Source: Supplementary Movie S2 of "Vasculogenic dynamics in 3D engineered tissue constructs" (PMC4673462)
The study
The authors seed human umbilical vein endothelial cells (HUVECs) together with human dermal fibroblasts (5:1), in fibrin, on macroporous PLLA/PLGA scaffolds, and use live confocal imaging to follow how the cells behave in these implantable constructs.

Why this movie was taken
It is part of the basic description of cell behaviour after seeding. Only red is seen in the two frames available; it is taken to be RFP-expressing HUVECs. Fibroblasts should be present but are not visible in these frames. No drug treatment is stated for this movie. Scaffolds were held on pins at 37 °C and 5% CO2; each image is a projection of a confocal z-stack, taken once per hour. The printed clock counts hours from day 3 after seeding, 0 to 95 h. Medium was changed and the z-stack reset after 48 h in long runs, so a jump in view is possible. Scale bar 200 µm; it is drawn longer in the last frame than in the first, so the magnification changes. Many frames are repeats.

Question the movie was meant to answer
How do the shape and arrangement of the endothelial cells change, if at all, over these four days?

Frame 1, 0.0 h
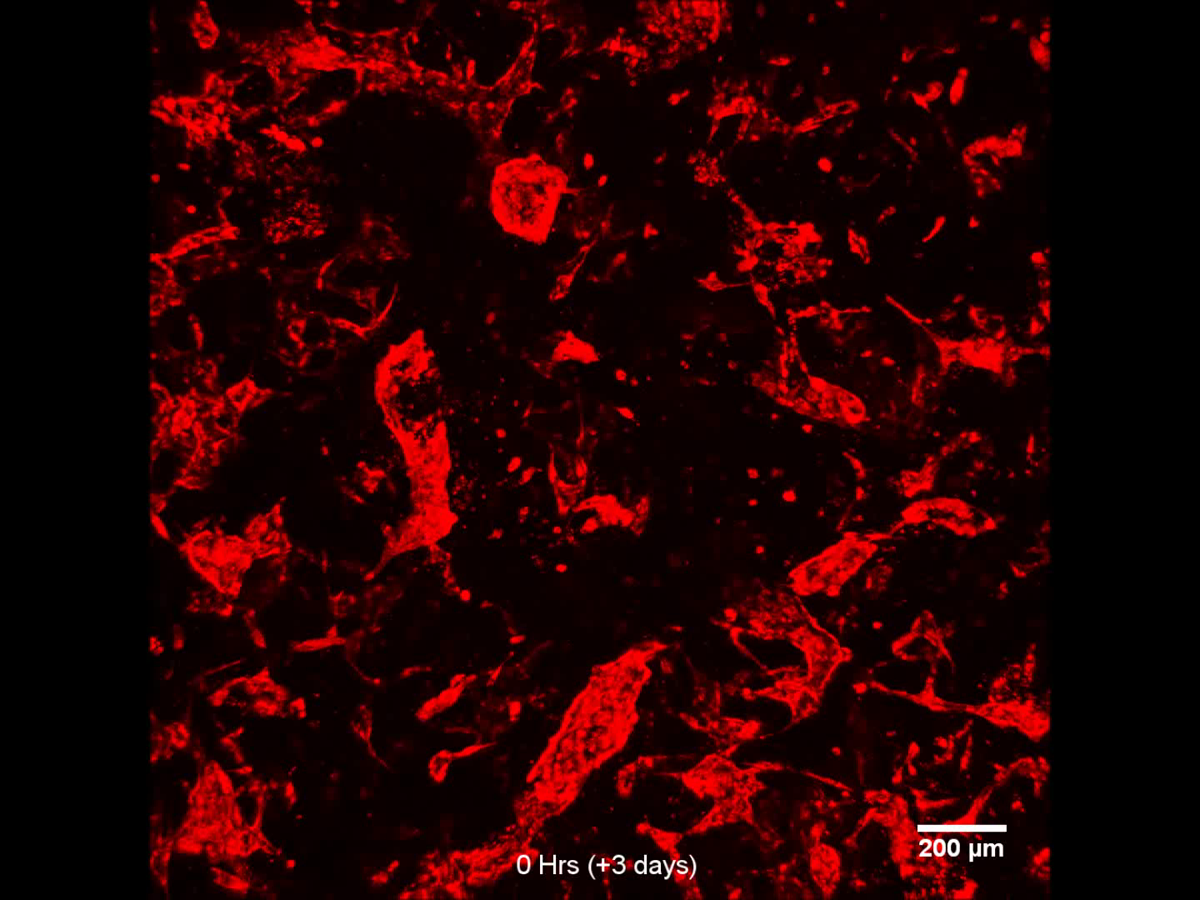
Human endothelial cells here are building a vessel network from scattered single cells, which is vasculogenesis rather than sprouting from an existing vessel. The RFP signal is taken to mark the HUVECs; the fibroblasts seeded with them, the fibrin and the porous polymer scaffold are unseen. In comparable co-cultures, endothelial cells grip fibrin through integrins, pull and degrade it as they migrate, and join through VE-cadherin into cords that can hollow into tubes. Fibroblasts support this with growth factors, new matrix and, in some cases, mural-like contact. The movie asks whether this arrangement keeps remodelling over the four days that follow day 3.

At day 3, assembly is well under way but patchy. Many HUVECs have gathered into thick multicellular bodies, some about 100–150 µm across and 400–500 µm long, and one compact rounded mass. Thin strands of elongated cells link some neighbouring clusters, probably early cords, while isolated rounded or spindle-shaped cells remain unincorporated; some may be dying. Large regions lack labelled cells and may be scaffold pores or struts, or fibrin occupied by fibroblasts. Some elongated structures have bright edges and dimmer centres, which could suggest lumens, but a projection cannot separate a hollow tube from a folded sheet or cells coating a pore wall.

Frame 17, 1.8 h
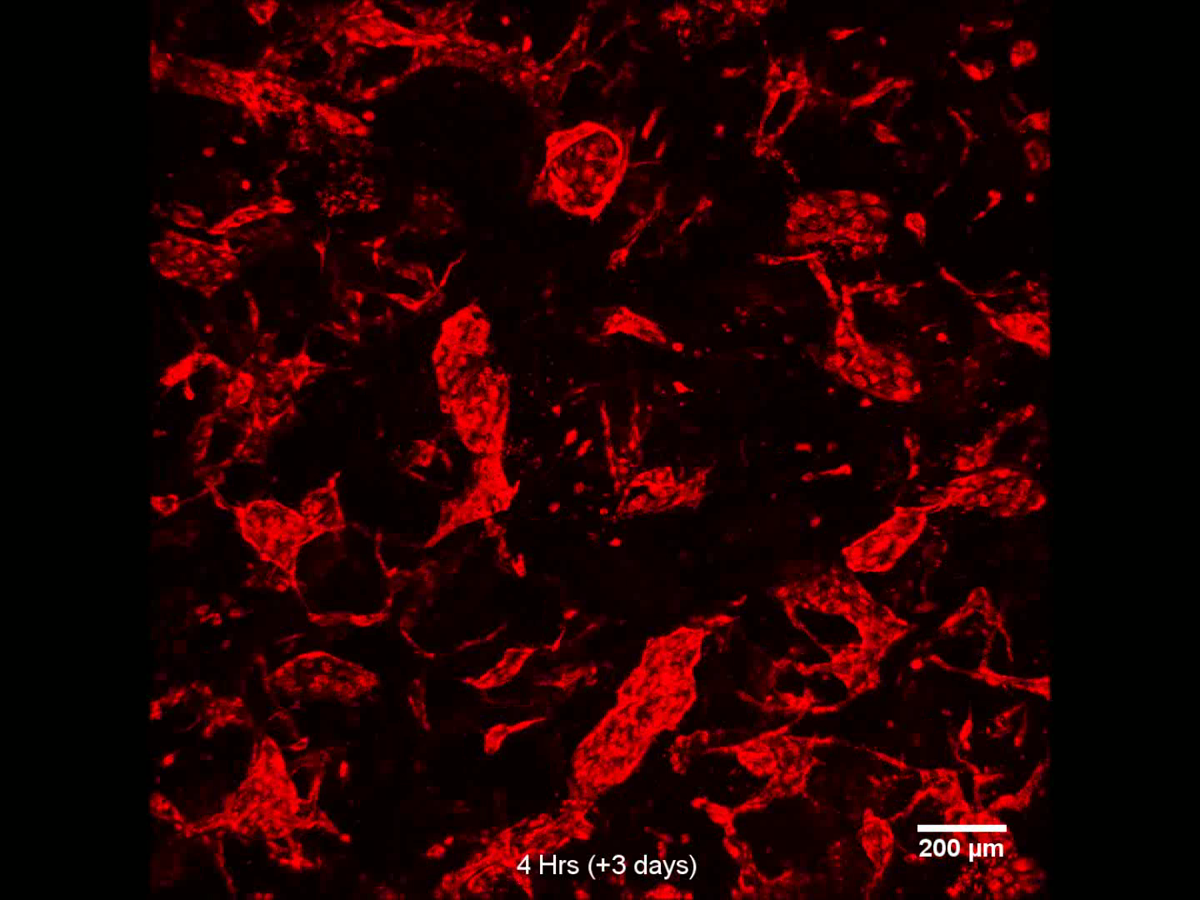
Over the four hours on the clock, the HUVECs fill out and smooth the multicellular bodies they had already built, rather than forming a new network. The long central body shows this best: an indentation in its side, roughly 80 µm wide, shrinks step by step until labelled cells span it. Neighbouring cells could crawl that far at usual endothelial speeds, though a focal shift could also bring hidden cells into the projection. A speckled cluster beside the branching strands likewise becomes a coherent, mesh-like patch, probably as cells spread and tighten junctions.

The rounded mass now shows a continuous rim around a cellular meshwork, so "compact" looks wrong: it may be a sheet lining a pore or a hollowing cyst, but no lumen is proven.

Most linking strands persist. Nearly all structures move together by about 130 µm, which points to drift of the construct rather than coordinated migration.

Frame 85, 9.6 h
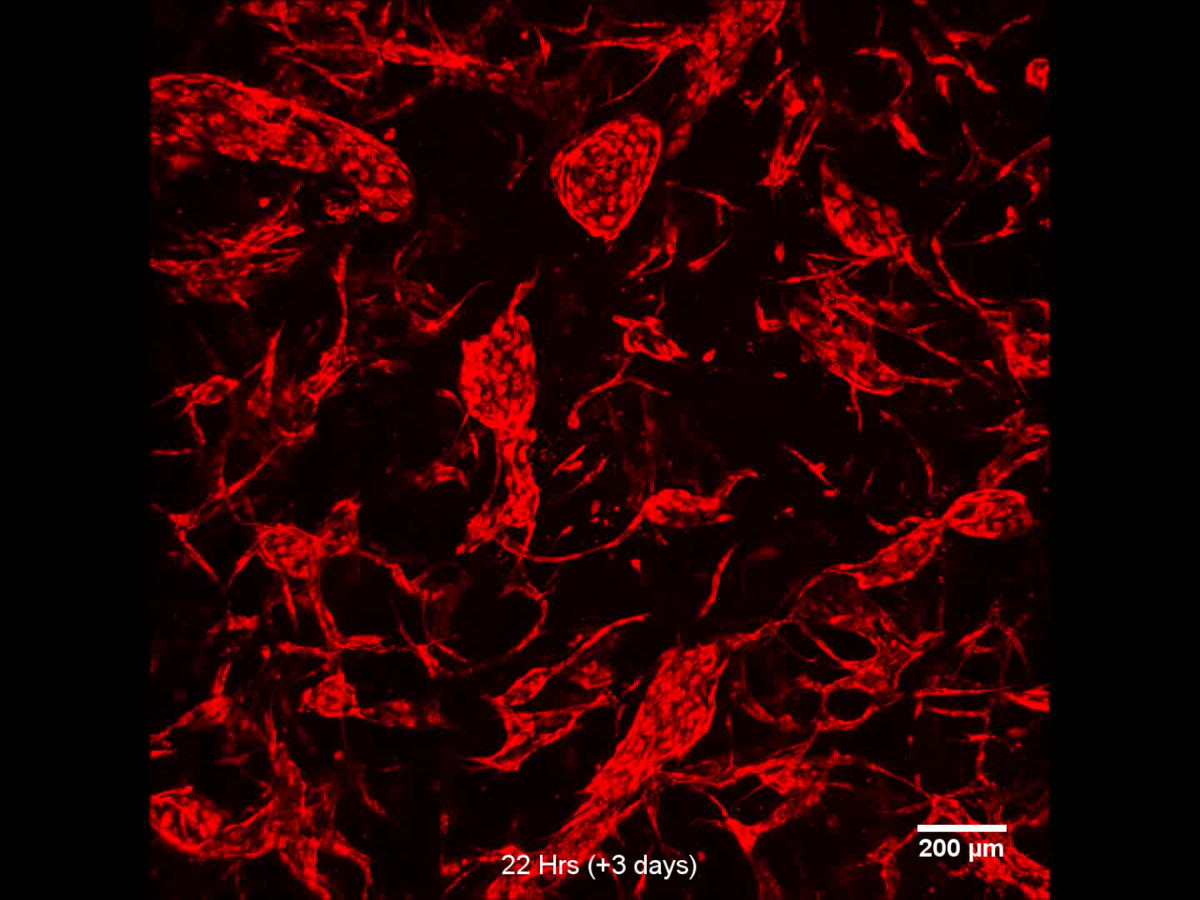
The HUVECs have now begun to build the network itself, extending slender multicellular cords between bodies that earlier were mostly separate. The clearest case is a new bridge about 350 µm long: a short process leaves the small cluster beside the central body by about 13 h, lengthens toward the body's tail by 16 h and meets it by 19 h, persisting at 22 h. At tens of µm per hour, cell elongation and migration along a pre-strained fibrin track or fibroblast path probably both contribute.

Several scattered rounded cells nearby become spindle-shaped, so at least some were viable rather than dying. The central body gathers into a bulb above a narrowing neck, as contractility under tension could produce.

The rounded mass widens from roughly 180 to 240 µm, and its cells become resolvable as a cobblestone layer, favouring a confluent sheet, perhaps on a pore wall. A ragged neighbouring band similarly broadens into a smooth-edged tongue. Lumens remain unproven.

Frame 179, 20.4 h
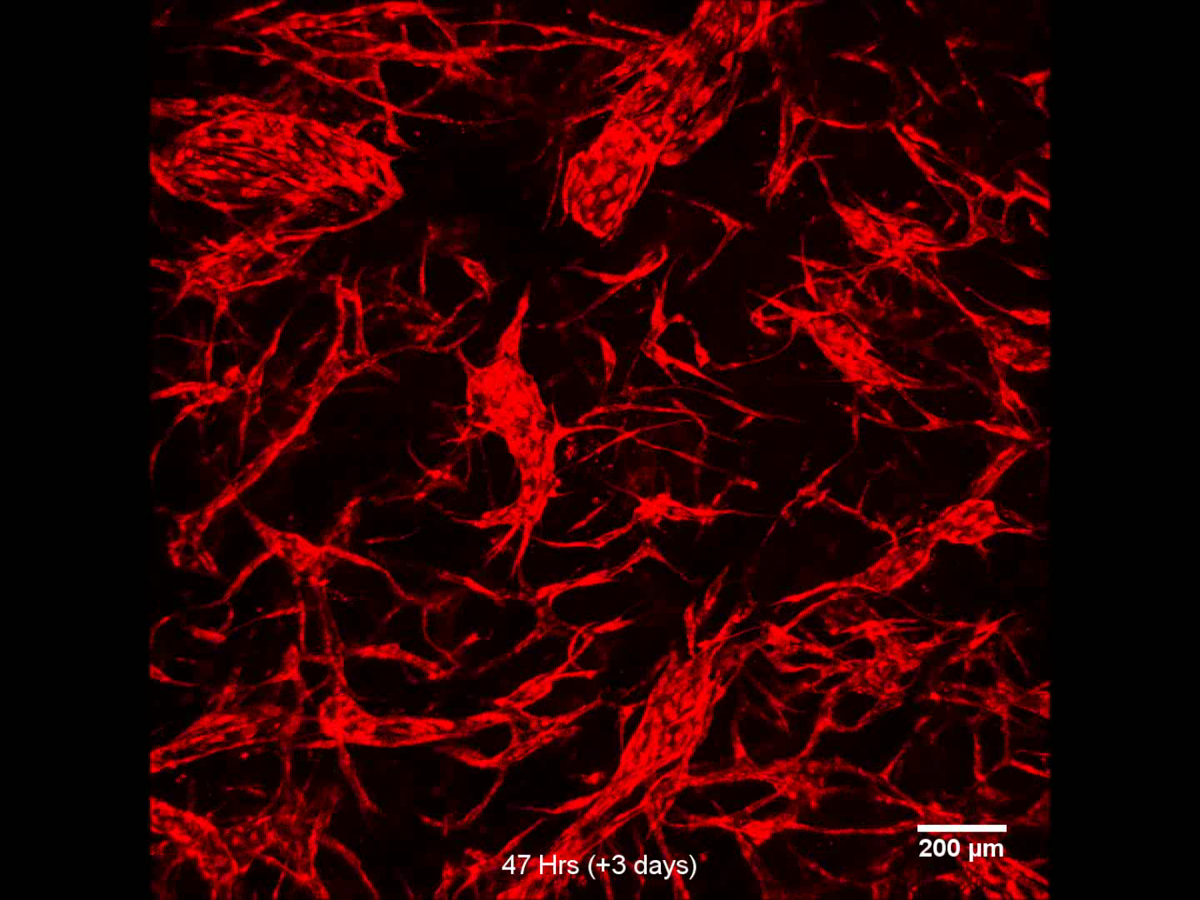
The HUVECs are converting compact bodies into a more continuous, branched network, and the bodies themselves now sprout. In the clearest fusion, the rounded cluster and its elongated neighbour join by about 30 h into one thick cord, which persists to 47 h. Spindle-shaped cells also string into fine strands across the sparse region beside the central body, mostly by 35 h. That body keeps a blunt tail until about 39 h, then extends pointed processes from its tail and sides by 47 h, resembling invasive tip cells; one reaches down to the cord beneath it from about 43 h. Growth factors and fibroblast-made tracks could guide them.

The oval sheet near the edge loses much of its cobblestone look by 35 h as its cells elongate and align, while the rounded mass largely keeps it. With no flow stated, tension from cell contraction is a likelier cause than shear. The rounded mass becomes continuous with the band behind it, so it is better read as one end of a larger sheet.

Pruning accompanies growth: a strand roughly 90 µm long that tied the cord beneath the tail to a neighbouring node at 37–39 h is gone by 41 h. The earlier 350 µm bridge thins where it meets the central body but still touches the side of the tail at 47 h.

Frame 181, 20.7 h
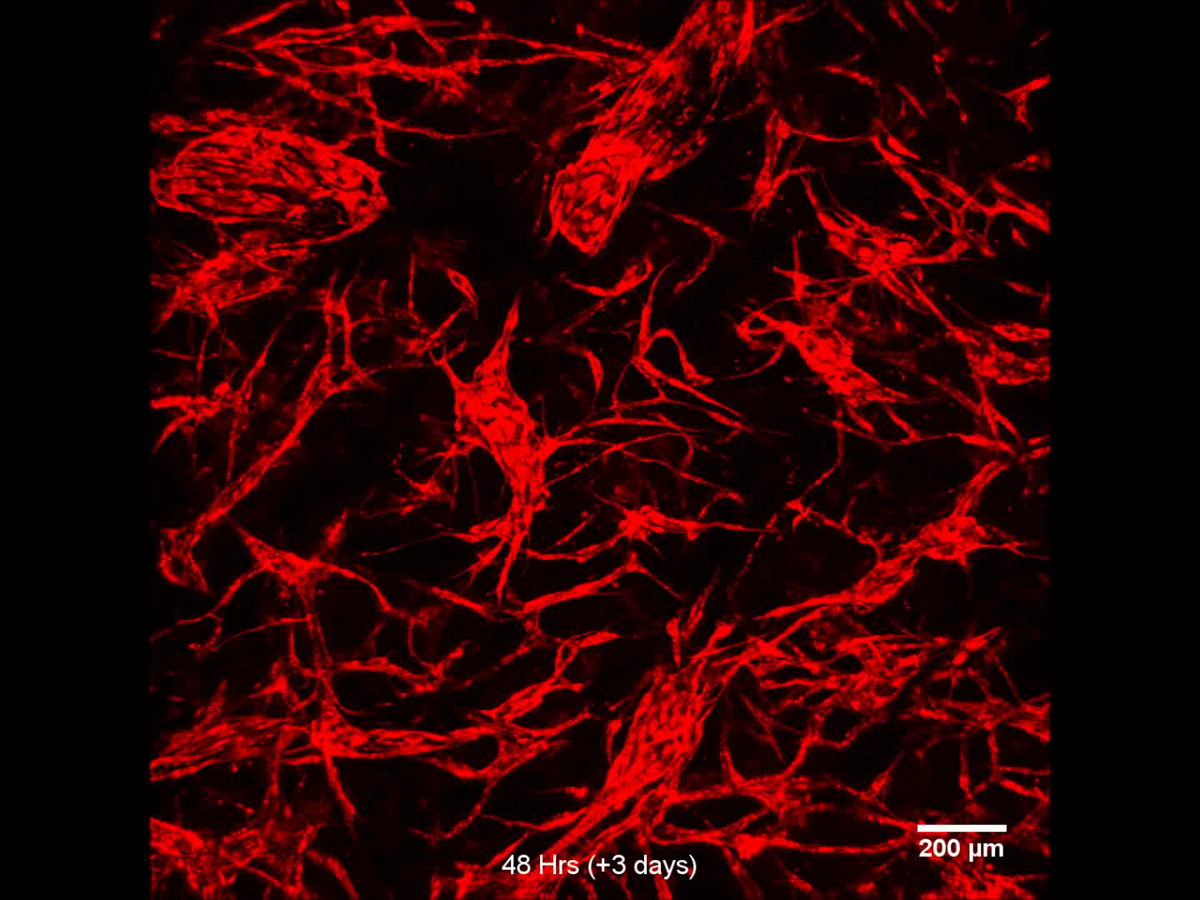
In this single hour the HUVEC network keeps its overall layout, while fine connections at its edges continue to remodel. The big sheets and the long cords persist, as expected if established junctions and matrix attachments are stable while thin processes turn over faster.

The clearest new contact is beside the central body. A branched cell there already had two downward processes at 47 h: one a thin thread to the strand below, the other ending just short of it. By 48 h the thread is thicker and the second process has joined the strand, so one link is new and one is reinforced. A curved strand below them, whose end stopped just short of the central body, now meets its shoulder. A nearby curved cell also points a tapered tip toward these strands and appears to touch one. All fit filopodial probing along fibrin followed by cell–cell contact, with VE-cadherin probably stabilising it, though contact in projection proves neither junctions nor a lumen.

The near-uniform shift of about 45 µm is construct movement, not migration. The large sheets show dimmer interiors and clearer edges, more likely from altered imaging depth around the 48 h reset than from hollowing.

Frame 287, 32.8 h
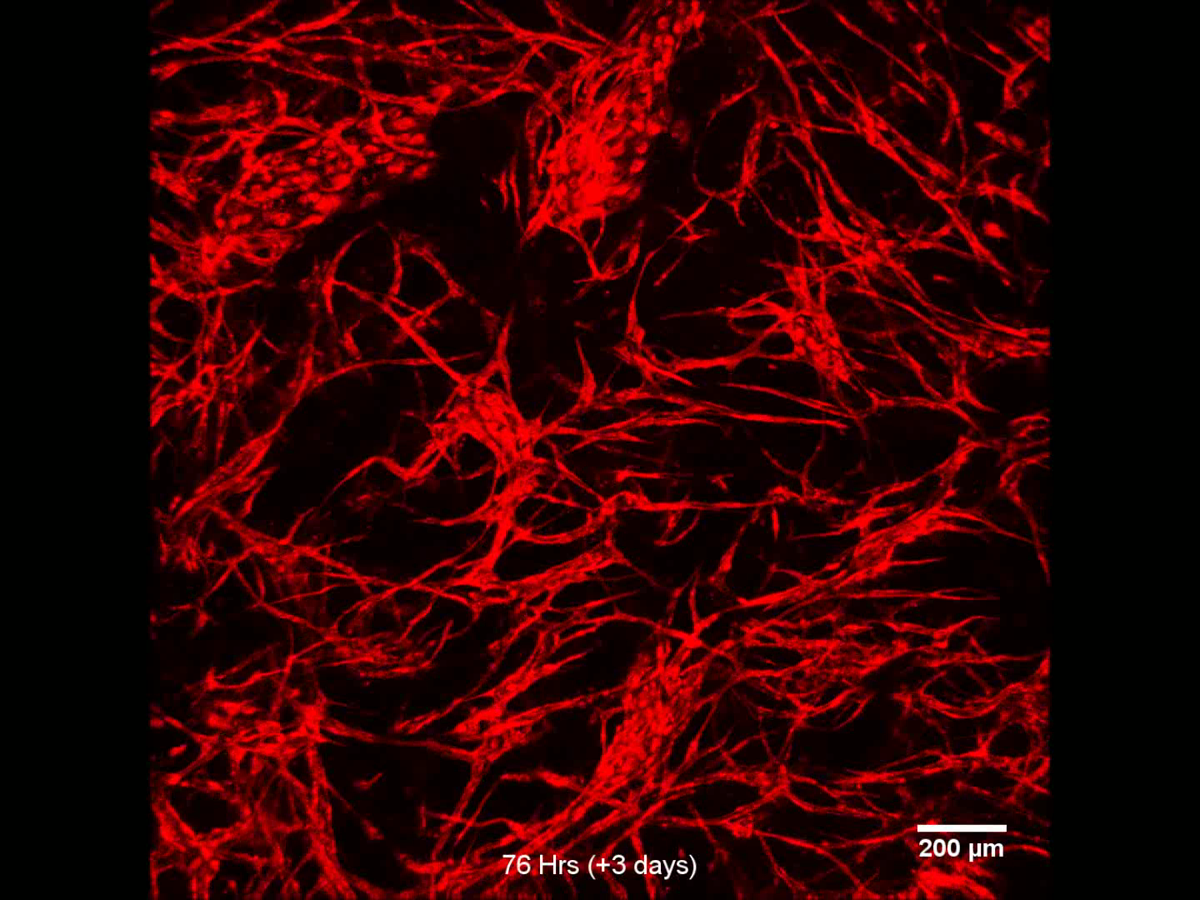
The HUVECs are redistributing from compact bodies and sheets into a finer, more interconnected mesh, with growth and pruning side by side. The central body's tail, a pointed process ending at the cord beneath it at 48 h, spreads into a foot from about 51 h and meets that cord by 54–59 h, as a leading cell would if it flattened on contact. Links to the neighbouring star-shaped cluster close a loop nearly 200 µm wide. The bulb meanwhile slims as a side arm lengthens, so its cells probably supply the new branches.

The thick cord assembled around 30 h breaks into beaded segments around 61 h and is a thin strand by 76 h. Cell withdrawal toward its ends would fit regression; death is possible but not shown.

Many new strands run nearly parallel to their neighbours, suggesting fibrin aligned locally by cell traction, perhaps with unseen fibroblasts. The oval sheet frays from about 54 h, when spindle-shaped cells push out through its rim and extend more than 100 µm beyond it by 58 h; the large upper sheet later sprouts at its tip. Individual bright cell bodies reappear in both sheets, so the earlier loss of cobblestone was not lasting and may partly have reflected imaging depth. Perfusable lumens remain unproven.

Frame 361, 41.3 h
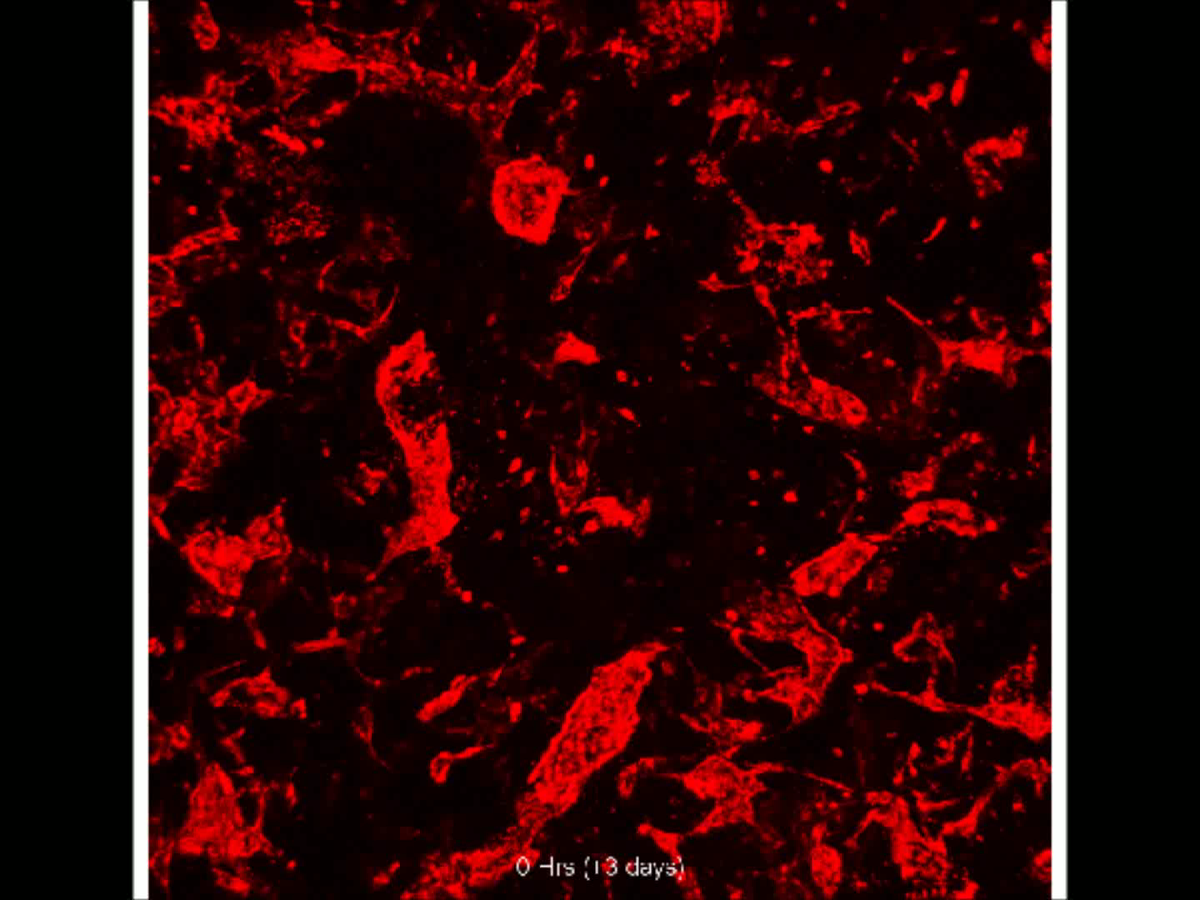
The HUVEC network keeps growing and filling in from 76 to 95 h, and then the clock returns to 0 h: the scattered bodies in the current frame are the day 3 starting state replayed, not a collapsed network. The crossing strands above the central bulb keep their layout for these 19 h, but remodelling as a whole does not slow. Images eight hours apart resemble each other slightly less than in the middle of the movie, and total strand length rises by about 10%, so cells are probably still elongating and joining.

The compact bodies continue to loosen. By about 83 h the central bulb and its side arm enclose a ring roughly 80–90 µm wide, more likely a mesh opening than a lumen. The lower oval sheet slims into strands, probably as its cells elongate and move out. The two upper sheets instead spread: the cell-free gap between them narrows from about 150 µm to less than 90 µm along most of its length. At their margins large bright cell centres sit in a faint continuous film, which fits flattened cells with a thick nuclear region and thin cytoplasm, spreading over a surface such as a pore wall, better than cells rounding up.

Overall, separate clusters became an interconnected network of slender cords. The cords are parallel mainly within neighbourhoods, since different regions point in different directions. Perfusable lumens remain unproven.

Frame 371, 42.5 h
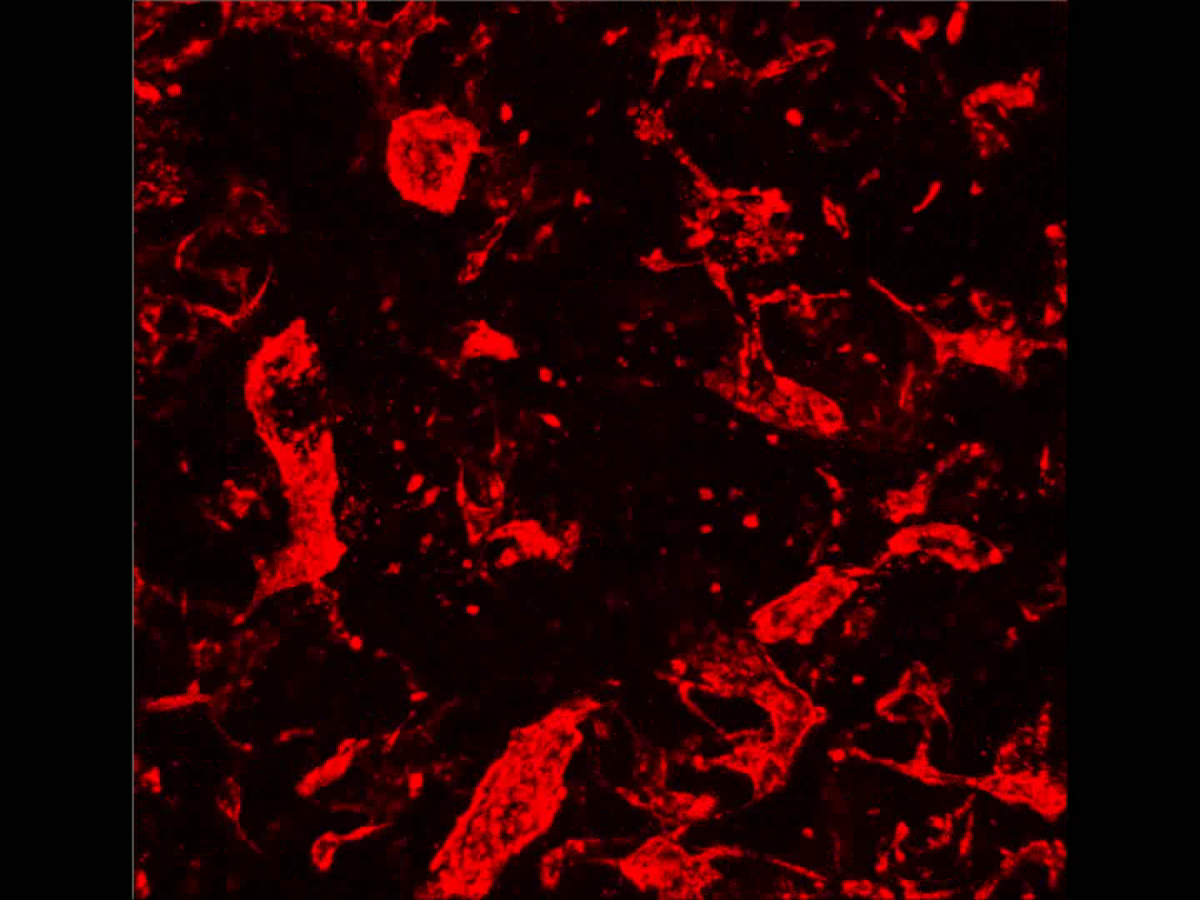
The HUVECs do not change over this interval. It is still the replayed day 3 starting state, now shown at higher magnification. Every cluster, strand and isolated cell keeps its shape and neighbours while all distances grow by the same factor of about 1.2, so the apparent widening is not cell spreading, migration or tissue growth.

The enlarged view makes the starting point easier to read. The central body still has its side gap open, edged by cells and holding only faint, speckled signal, as expected before the HUVECs span it over the next few hours. On the other side of the sparse region, a strand already joins the speckled cluster to an elongated body, and two thick bodies nearly meet end to end. Such short distances probably favour early fusion, because cells can reach one another through fibrin they are already pulling on. The isolated rounded cells have not yet spread, and this view cannot show whether they are viable.

